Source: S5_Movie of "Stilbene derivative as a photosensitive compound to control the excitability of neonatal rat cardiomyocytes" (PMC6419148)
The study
The authors grow confluent layers of ventricular cardiomyocytes from 1-2-day-old Wistar rats and test how c-TAB, a stilbene compound with trans and cis forms, affects their electrical excitability, with or without near-UV light and washout.

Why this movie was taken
It belongs to the set on the cis form (S5-S11). The caption gives no condition; from the file order it is most likely the untreated control layer, filmed before cis-c-TAB (50 µM) was added, but this is not certain. The cells are loaded with the calcium dye Fluo-4 (grey levels, brighter when calcium rises), excited with blue light at 490 nm and filmed through a macro-view microscope with an image intensifier. Single panel, no labels. The methods give 50 frames per second, but about half of the file's 1000 frames are repeats, so real timing is uncertain. No scale bar. Some layers were paced with an electrode; whether this one was is not stated.

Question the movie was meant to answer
Is there calcium activity in this cell layer and, if so, where does it appear, how does it change across the field, and does it repeat?

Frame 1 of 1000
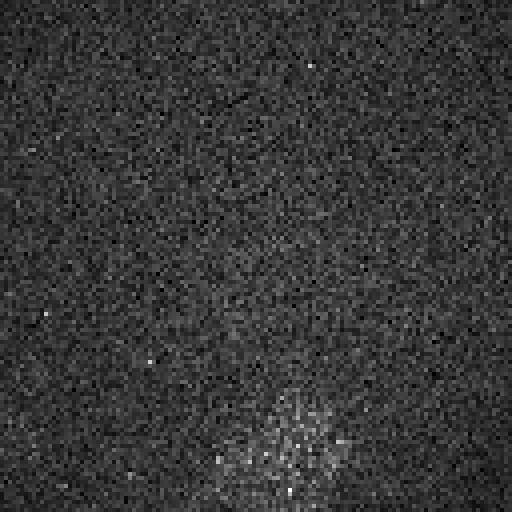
Most of this heart cell layer is at rest, with calcium raised in only one patch at the edge of the field. The tissue is a confluent sheet of neonatal rat ventricular myocytes. In such sheets, gap junctions carry depolarising current from cell to cell: sodium channels fire the action potential, L-type channels admit calcium, and this entry triggers further release from the sarcoplasmic reticulum through ryanodine receptors. SERCA pumps and sodium-calcium exchange then clear the calcium. Fluo-4 therefore reports excitation indirectly, through a calcium transient that outlasts the action potential upstroke. The study asks whether c-TAB alters this excitability; this layer is probably the untreated reference, so its activity would set the baseline.

In this frame, Fluo-4 is low and nearly uniform across the sheet, and the central cells in the close-up show only camera noise, consistent with diastolic calcium. The exception is the brighter cluster at the lower edge, too broad and coherent to be noise and, at macro-view scale, probably many cells. It could be a wave starting at a spontaneous focus or electrode, a wave entering from outside, the fading tail of one, or cells with lasting calcium overload or heavier dye loading. One frame cannot separate these; spread into the resting sheet would favour a propagating wave.

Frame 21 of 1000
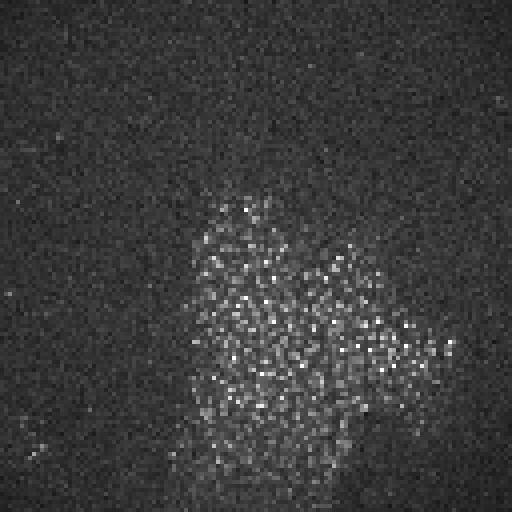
Excitation is spreading from cell to cell through the resting sheet. The active patch at the lower edge has grown past the middle of the field, with newly active cells in the main sheet always next to those already active. This rules out a fading tail, or fixed overload or heavy dye loading, as the main explanation. It fits action potentials passed through gap junctions, each followed by calcium release, though Fluo-4 does not show voltage and the origin may lie outside the field.

The wave does not spread evenly. Near its entry, both flanks stay almost fixed while the front advances; farther in, it splits into one lobe running ahead and another turning sideways. Lateral conduction is therefore probably slow or blocked, through weak coupling, low excitability, fibroblasts or gaps, or cells still refractory from an earlier beat. Even the forward front slows for a few frames (about 11-17) along a line just short of mid-field, then speeds up again, so coupling or excitability probably varies along the main path too. Cells at the entry edge have begun to dim, suggesting calcium removal behind the front. Well apart from the wave, a few cells at the side edge near one lower corner are active from the first frames onward.

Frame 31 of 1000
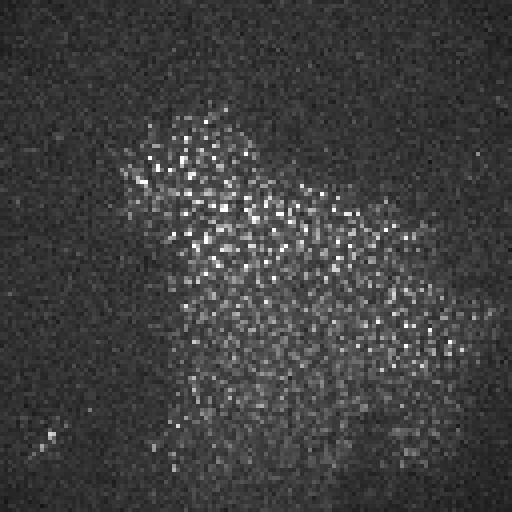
The excitation wave is now turning around the end of the boundary that held its flank, while the cells behind it begin to recover. The two lobes have merged into one broad oblique front as the resting cells between them fired. Past the end of the nearly fixed flank, the leading cells recruit neighbours sideways into quiet tissue as well as ahead. Those sideways cells are excitable, so the block is local to the flank, whether from poor coupling or cells still refractory. A wave that pivots like this could circle back and re-enter, but no return is visible yet.

Fluo-4 is now brightest in a band behind the front and clearly weaker toward the entry edge, supporting the earlier reading of calcium removal, probably by SERCA and sodium-calcium exchange. Incomplete decay shows the transient outlasting the front's passage. Near the opposite lower corner, the few active cells form a short oblique row: new cells light one after another on the inward side while the outermost dim. This looks like a separate, sparse and slow spread from the side edge, although neighbours firing independently could look similar.

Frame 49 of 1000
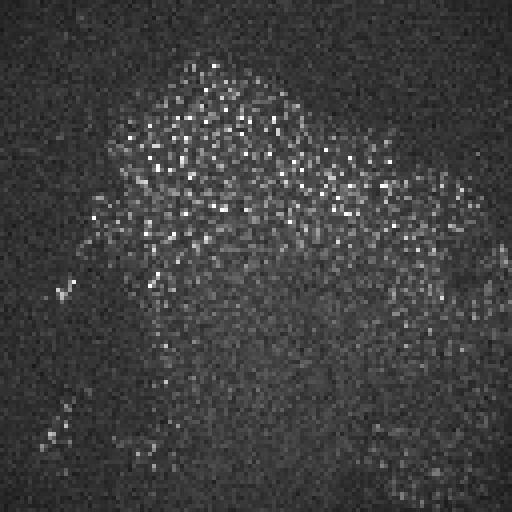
The excitation wave is now broad and curved: its front advances into resting cells while its ends creep sideways and back toward the entry edge. The main front keeps a continuous edge, consistent with well-coupled, excitable tissue ahead. On the blocked flank, only sparse cells fire. A small outgrowth leads to a separate cluster that brightened partway through the interval, and the flank nearer the entry edge has also shifted slightly outward. That revises the earlier idea of block: conduction there is at least partly slow and patchy, probably through few coupled myocytes or cells still recovering. The corner group continues its own sparse advance inward from the side edge, with a few more cells active.

Across the field, a fainter patch has extended toward the corner beside the entry region. Behind the front, Fluo-4 has fallen close to resting level over much of the sheet as calcium is cleared. Those cells may soon be excitable again, making re-entry possible, but none has visibly refired.

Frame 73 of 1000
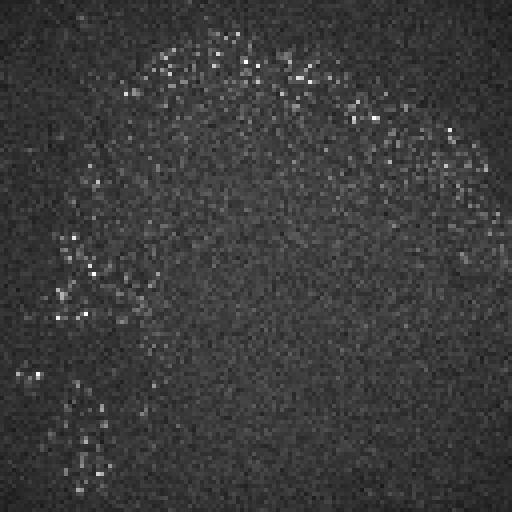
The first wave is thinning to a narrow arc near the far side of the field as recovery overtakes its slowing advance. The front still recruits new cells along its length, but calcium falls across the broad active region behind it, so the raised zone shrinks from the rear. Because the depth of this zone reflects conduction speed times transient duration, slower conduction is the main cause: the front now moves at about a quarter of its mid-sheet speed, whereas the transient at half height stays close to 30-35 frames. Weaker coupling or excitability there is a likely reason; dimmer edge illumination could exaggerate the thinning. Recovered cells remain slightly brighter than unexcited ones, probably from residual calcium.

On the formerly blocked flank, the outgrowth has joined the separate cluster, and activity now creeps back toward the entry edge, filling part of the quiet pocket. This confirms slow, patchy conduction over permanent block. The isolated group has also spread toward the main sheet as its first cells dimmed, like a small wave, and a few cells beside it have newly fired. Such slow pathways could support re-entry, but the recovered interior has not refired. The patch beside the entry region has faded.

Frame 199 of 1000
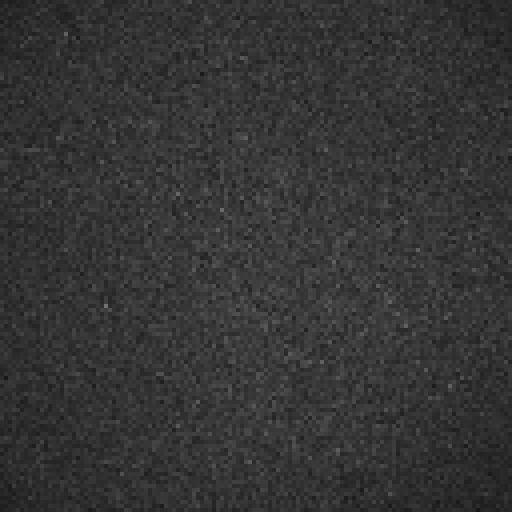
The first wave has died out, and the whole sheet is back to diastolic calcium without re-entry. The main front carried on into the far edge and adjacent corner and left the field there, while the cells behind it recovered. On the slow flank, the creeping outgrowth and the isolated group's small wave moved toward each other, shrank to one cluster in the quiet pocket between them, then faded. This fits a collision: each wave probably met cells still refractory from the other, leaving nothing excitable to recruit. That would close the slow pathway raised earlier as a possible re-entry route.

Two single-cell-sized spots then fire on their own. One, behind the far front, is dark when its neighbours have already recovered and lights up about 30 frames after the wave has passed; its transient lasts about 50 frames at half height against about 30 in the sheet. Another lights up late inside the recovered sheet. Neither recruits neighbours, so these are probably automatic but poorly coupled cells, the first also with slow calcium removal. Fluo-4 is now near uniform apart from dimmer edges, and no second beat has begun.

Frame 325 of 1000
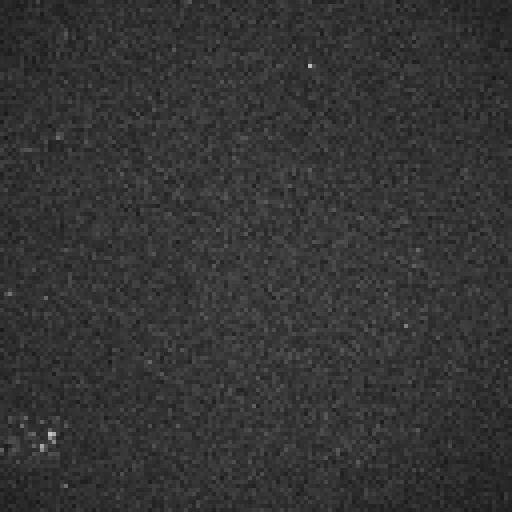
The sheet as a whole stays at diastolic calcium, but small groups of cells are firing without setting off a second beat. Near one lower corner, a pair of cell-sized spots brightens strongly, fades and goes quiet. Activity at the nearby edge then gives way to a looser cluster, whose brightest cells shift a little inward by this frame. That shift suggests weak local spread, though neighbouring cells firing independently would look similar. Elsewhere along the margins, a few spots rise and fade without recruiting neighbours.

The cells are probably releasing calcium spontaneously from the sarcoplasmic reticulum or firing from automaticity; cultured neonatal rat monolayers are known to beat spontaneously (PMC4452796). The surrounding sheet has had time to recover, so refractoriness is an unlikely reason for the failure to spread. A small source losing current to many resting neighbours, or poor coupling, fits better. At least one of the lone bright points inside the sheet is a real cell rather than intensifier noise: it fires at the same place as after the first beat, about 155 frames later, with the same rise and decay.

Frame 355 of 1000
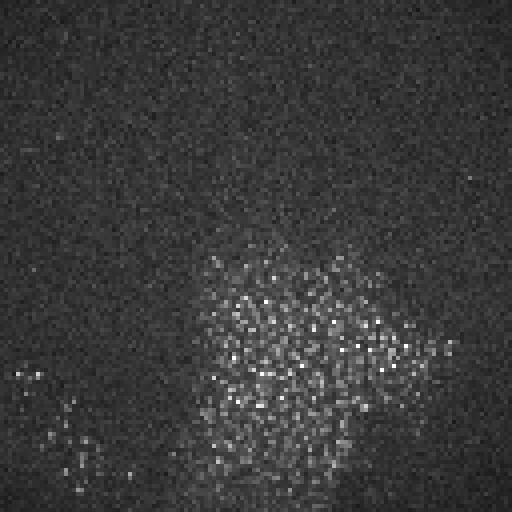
The sheet is firing a second beat: a new wave enters from the same lower edge as the first and spreads through neighbouring resting cells to mid-field. With the whole sheet quiet beforehand, a recurring trigger at or beyond that edge (an automatic focus or an electrode) fits better than re-entry within view, although a circuit outside the field remains possible.

The path also repeats. The flanks near the entry barely widen, while farther in the front broadens and sends a lobe sideways around a pocket of quiet cells. After such a long rest, leftover refractoriness is unlikely, so this pocket probably reflects lasting poor coupling, low excitability or non-myocytes.

In the corner group, new cells fire farther inward and along the edge as the first ones dim, forming a sparse arc. This strengthens the case for slow local spread over independent firing. Resting tissue still separates most of this arc from the main wave, so it is not the visible source of the beat.

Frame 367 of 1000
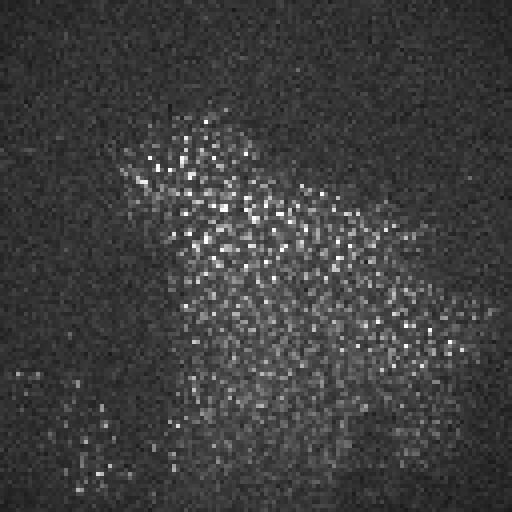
The second wave is retracing the first: its two forward lobes have merged into one oblique front, which now turns around the far end of the fixed flank. One lobe ran ahead, the resting cells between the lobes then fired, and the tip began recruiting cells sideways. Repeating this route after a long rest points to a stable conduction map, probably set by coupling and cell composition rather than by leftover refractoriness.

Conduction is fast ahead but slow sideways. The lateral lobe gains little ground outward, yet its cells recruit neighbours back toward the entry edge, along the far side of the quiet pocket. The pocket's core stays dark, so current reaches its surroundings by a detour. Near the entry, Fluo-4 is already falling as calcium is cleared.

In the corner group, the outermost pair dims while cells farther inward fire. A few sparse cells also fire just outside the main flank, narrowing the resting gap between the two; a collision like the first beat's is possible, but they have not met.

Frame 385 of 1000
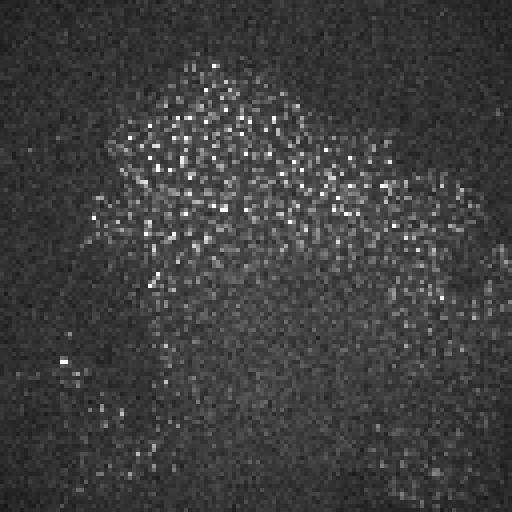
The second beat is now a broad, arched wave running into the far half of the sheet, while the cells behind it recover. Its front keeps recruiting resting neighbours along a continuous edge, and Fluo-4 has fallen close to baseline across the interior, with clearance catching up from the entry side as in the first beat.

Conduction stays slow at the sides. Past the far end of the slow flank, a small outgrowth of cells has fired, and sparse activity edges outward along the flank toward the entry edge. On the opposite side, the lateral lobe has reached the field margin, and its backward branch has travelled round the quiet pocket to near the entry edge, with a few cells now firing at the pocket's border.

In the corner group, scattered cells bridge the gap to the main flank and then dim, while others fire farther inward. The recovered interior does not refire, so the two have probably met and partly extinguished each other; re-entry is not visible.

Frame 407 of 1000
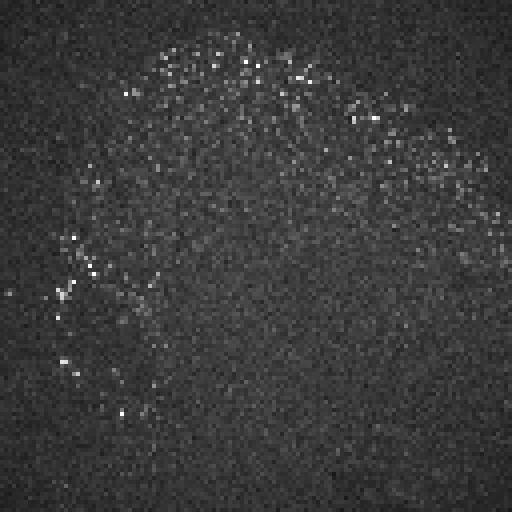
The second wave is shrinking to a thin arc near the far side of the sheet because recovery is overtaking its front, as in the first beat. New cells still fire along the leading edge, but it gains little ground while Fluo-4 falls across the broad zone behind it. A repeat after full rest suggests slower conduction is a lasting property of this region. The branch around the quiet pocket and the patch beside the entry have faded without visibly igniting the pocket's core.

On the slow flank, the outgrowth has become a sparse chain of firing cells that bends back toward the entry edge, probably along a few coupled myocytes. It now approaches the corner group, where a few cells are still bright while most neighbours dim. These fired among the last, shortly before this interval, and their transients are somewhat longer than usual (about 40 frames at half height against about 30), so they mark where the group's spread has reached rather than further advance. A short resting gap still separates the two. Re-entry through this route would need excitable cells beyond it, but the recovered interior has not refired.

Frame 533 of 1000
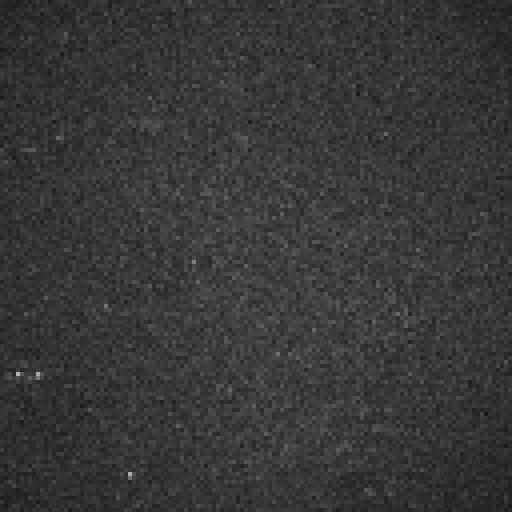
The second wave has died out and the sheet is back at diastolic calcium, again without re-entry. The front carried on into the far edge and adjacent corner and left the field there, while calcium was cleared behind it. A small rise in signal over almost the whole field near frames 500-515 comes with no front or local activity and is more likely illumination than calcium. On the slow flank, the creeping chain and the corner group came together, shrank to a few bright cells between them and faded. The recovered interior stayed quiet, which fits the collision proposed for the first beat. That this ending recurs suggests tissue layout sets it more than chance.

The same lone cell behind the front fired after the wave had passed, as after the first beat, and decayed slowly. The cell inside the recovered sheet also fired again, still at an interval of roughly 150 frames. Both appear to be automatic cells too weakly coupled to drive the sheet.

Near the corner, a pair of spots active late in the beat went dark and has brightened again without recruiting the sheet, while a lone spot has lit nearer the entry edge. These are probably spontaneous local firings, too small or weakly coupled to start a beat.

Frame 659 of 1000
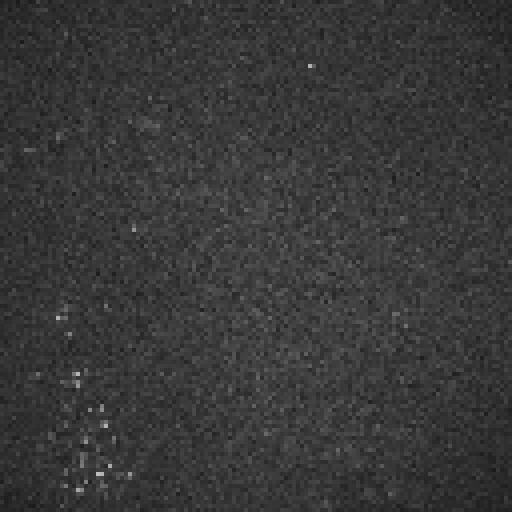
The main sheet rests at diastolic calcium while the corner group launches its own slow, sparse wave. A few cells fire at the side edge near the lower corner, then cells farther inward, and those at the edge dim. By now, scattered active cells form a loose band running inward and along that edge. This ordered advance strengthens the case for cell-to-cell spread, and because no main beat is under way, the group must have its own trigger, within it or just outside the field.

The wave needs about a hundred frames to cross a small part of the field, whereas the main front reached mid-field in tens. Such slowness suggests few myocytes linked by weak junctions, with many silent cells between them; diffusing calcium or a messenger, rather than action potentials, is also possible.

The outer pair fades, fires again and goes quiet, and cells just inward of it then light up. The well-coupled sheet is rested yet not ignited, probably because this sparse source supplies too little current.

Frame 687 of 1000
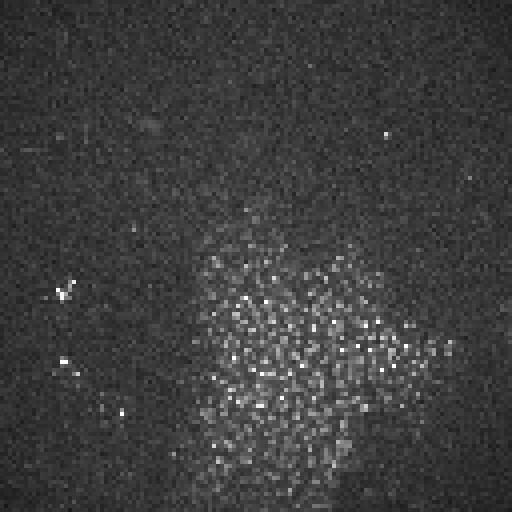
The sheet is firing a third beat. Excitation enters from the same lower edge and spreads cell to cell past mid-field, while cells already recruited keep brightening as their calcium continues to rise behind the front. The main front has reached a similar stage roughly 330 frames after each preceding beat, so the trigger is close to regular. That fits an electrode or a steady automatic focus at or beyond the edge; a stable circuit outside the field is not excluded.

The route holds too: one flank stays nearly fixed, and a lobe pushes sideways past the still-dark pocket. This strengthens the case for conduction paths set by lasting coupling and cell composition.

The corner group's slow wave began before this beat and has moved on, its outer cells dimming while a thin arc fires farther inward. Its edge cells were active around the start of the first beat, led the second by about 40 frames and this one by about 110, so the group runs faster than the main trigger and is not locked to it. Resting cells still separate the two waves.

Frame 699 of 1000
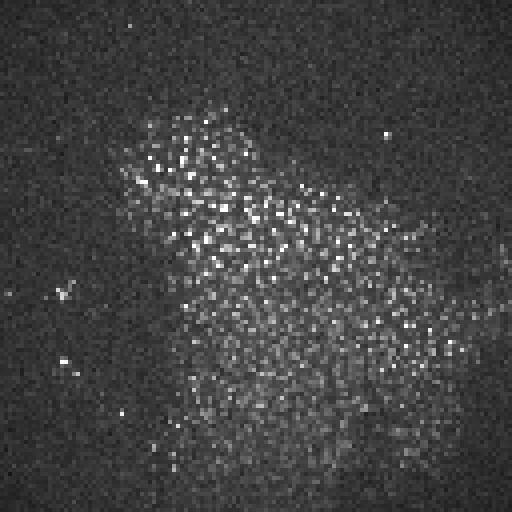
The third wave is following the route of the second at nearly the same pace. Its forward lobe runs ahead, the resting cells between the lobes then fire, and one oblique front forms whose tip turns around the far end of the fixed flank. Newly recruited cells appear faint and brighten over several frames, as expected if each action potential passes quickly while calcium release builds up behind it. Fluo-4 is already falling toward the entry edge.

Sideways conduction is again much slower. The lateral lobe's tip gains little ground, while cells near the field margin fire slightly ahead of it before joining it, perhaps reached by a path that is faint or outside the field. Another branch recruits cells back around the quiet pocket, whose core stays dark for a third beat, strengthening the case for a lasting local defect.

The corner group's arc has hardly advanced. A few sparse cells now fire between its inner end and the main flank near the entry, narrowing the resting gap, but the two have not visibly met.

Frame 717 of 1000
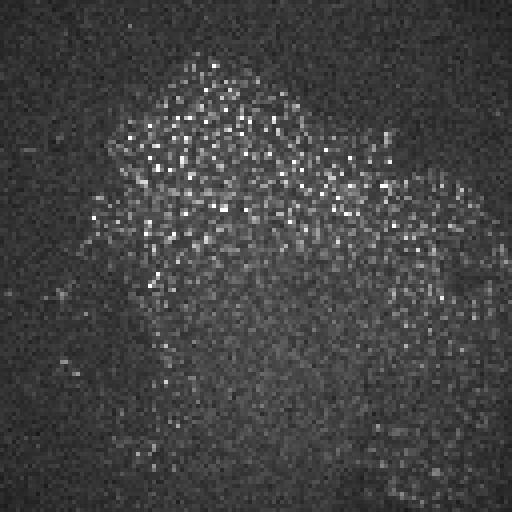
The third beat is now a broad arch running into the far half of the sheet, at the stage the second reached about 30 frames after its own mid-field point. Pace as well as route therefore repeats, as expected if lasting tissue properties set conduction. The front recruits resting cells along most of its length, while Fluo-4 falls across the interior as cells clear calcium.

Past the end of the slow flank, an outgrowth of cells fires early in the interval, then barely advances, and sparse cells light along the flank back toward the entry. The branch around the quiet pocket has almost reached the entry edge; its core stays dark.

The lone cell that fired behind the first two waves fired ahead of this one, some 30 frames before the front reached it, and recruited no neighbours. It therefore keeps its own rhythm, and its current is probably too small, or too poorly coupled, to excite well-rested tissue, supporting the source-load explanation.

The corner group's arc has mostly dimmed with little new firing inward, and has not visibly joined the outgrowth.

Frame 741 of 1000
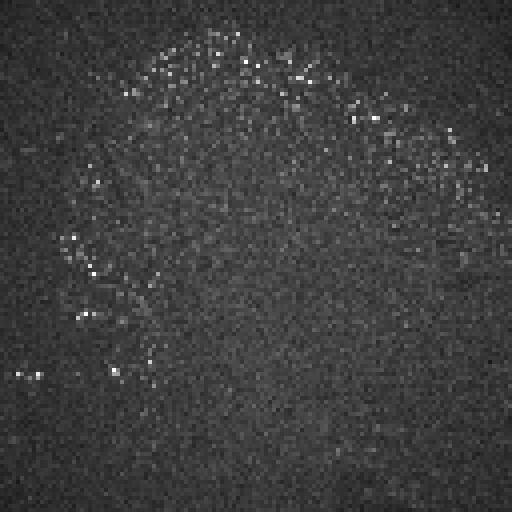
The third wave is shrinking to a thin arc near the far side because recovery is overtaking its front, at about the same interval after mid-field as in the second beat. Cells still fire along the leading edge, but it advances only a little while Fluo-4 falls to near baseline across the interior. Slower conduction in this region has now recurred in three beats. The branch around the quiet pocket and the patch beside the entry have faded without visibly igniting the pocket's core.

On the slow flank, the outgrowth bends back toward the entry edge as a sparse chain. A small cluster ahead of it fires before the chain draws near, so it was probably reached by a hidden path or fired on its own. Toward the corner group, the arc has dimmed, but a few spots light in turn toward the side edge and stay bright. This could be weak outward spread or independent firing. Quiet tissue still separates these sparse groups, and the recovered interior has not refired.

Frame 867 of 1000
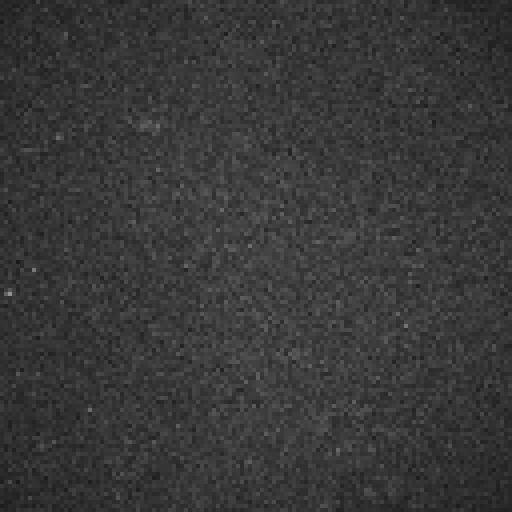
The third wave has died out as the first two did, and the main sheet is back at diastolic calcium without re-entry. Its front recruited cells to the far edge and left through the adjacent corner while cells behind cleared calcium. The last bright cells there fired with the front itself and then decayed. The lone cell that fired behind the first two waves did not do so this time, having already fired ahead of the front.

The slow flank ends differently. The chain shrinks to a few cells, the last active ones lying closer to the side edge. The outer pair there, which had gone quiet, then fires again. Leftover activity may have re-excited it, but spontaneous firing is equally possible. A clean collision is therefore less certain for this beat; sparse conduction may simply have failed.

Near the lower corner, a few cells fire inward from the edge and fade, like a weak repeat of the corner group's slow wave that dies early, and two spots have lit elsewhere along the side. None ignites the rested sheet. If the main trigger keeps its spacing, the next beat would reach mid-field around the recording's end.

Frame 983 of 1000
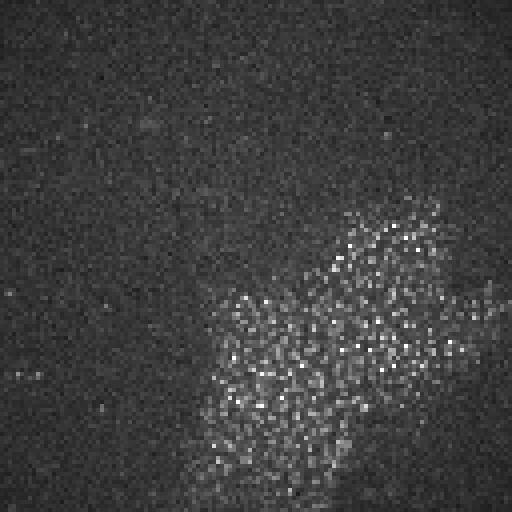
The sheet is firing a fourth beat, and this one also starts at a new focus inside the field. While the usual entry region is still dark, a few cells beyond the quiet pocket light up and grow into a compact patch, which spreads outward on all sides around a fixed centre. The usual edge wave begins about 10 frames later. In each earlier beat this tissue fired about 28 frames after the entry edge, so the entering wave cannot have reached it here. Spread from a centre well inside the sheet favours a local spontaneous focus, though firing out of the imaged layer or along a very faint path is not excluded. Patch and edge wave meet and merge into one oblique band past mid-field, with a branch already at the side margin.

At the usual entry edge itself, the beat comes about 300 frames after the last, against about 330 before, so fixed-interval pacing there now looks less likely. The flank near the entry and the dark pocket persist, so the lasting conduction map still holds.

Near the corner, sparse cells fire and fade, and the outer pair fires again. The lone cell farther ahead also fires once more and fades without recruiting neighbours.

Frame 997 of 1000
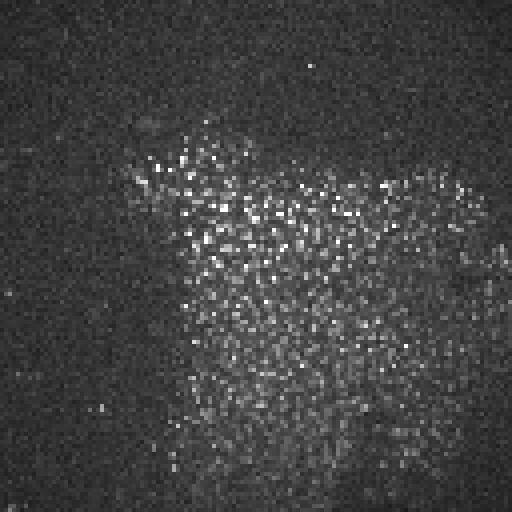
The fourth wave, despite its unusual start, is settling onto the familiar route. Cells beyond the early patch led at first but have since advanced only a little. Along the slow flank, by contrast, neighbouring cells fired quickly, filled the notch between the two sides and overtook them, and the tip now turns sideways around the flank's far end. Local coupling and excitability therefore seem to set speed and direction more than the site of origin does.

Fluo-4 is brightest just behind this front and is falling toward the entry edge and in the early patch, as calcium is cleared. Cells have also fired around the far side of the quiet pocket, back toward the entry, while its core stays dark for a fourth beat.

Near the corner, the outer pair has faded and another spot lights at the lower edge. A lone spot far ahead of the front stays bright without recruiting neighbours. With three frames left, this beat's ending will not be seen.

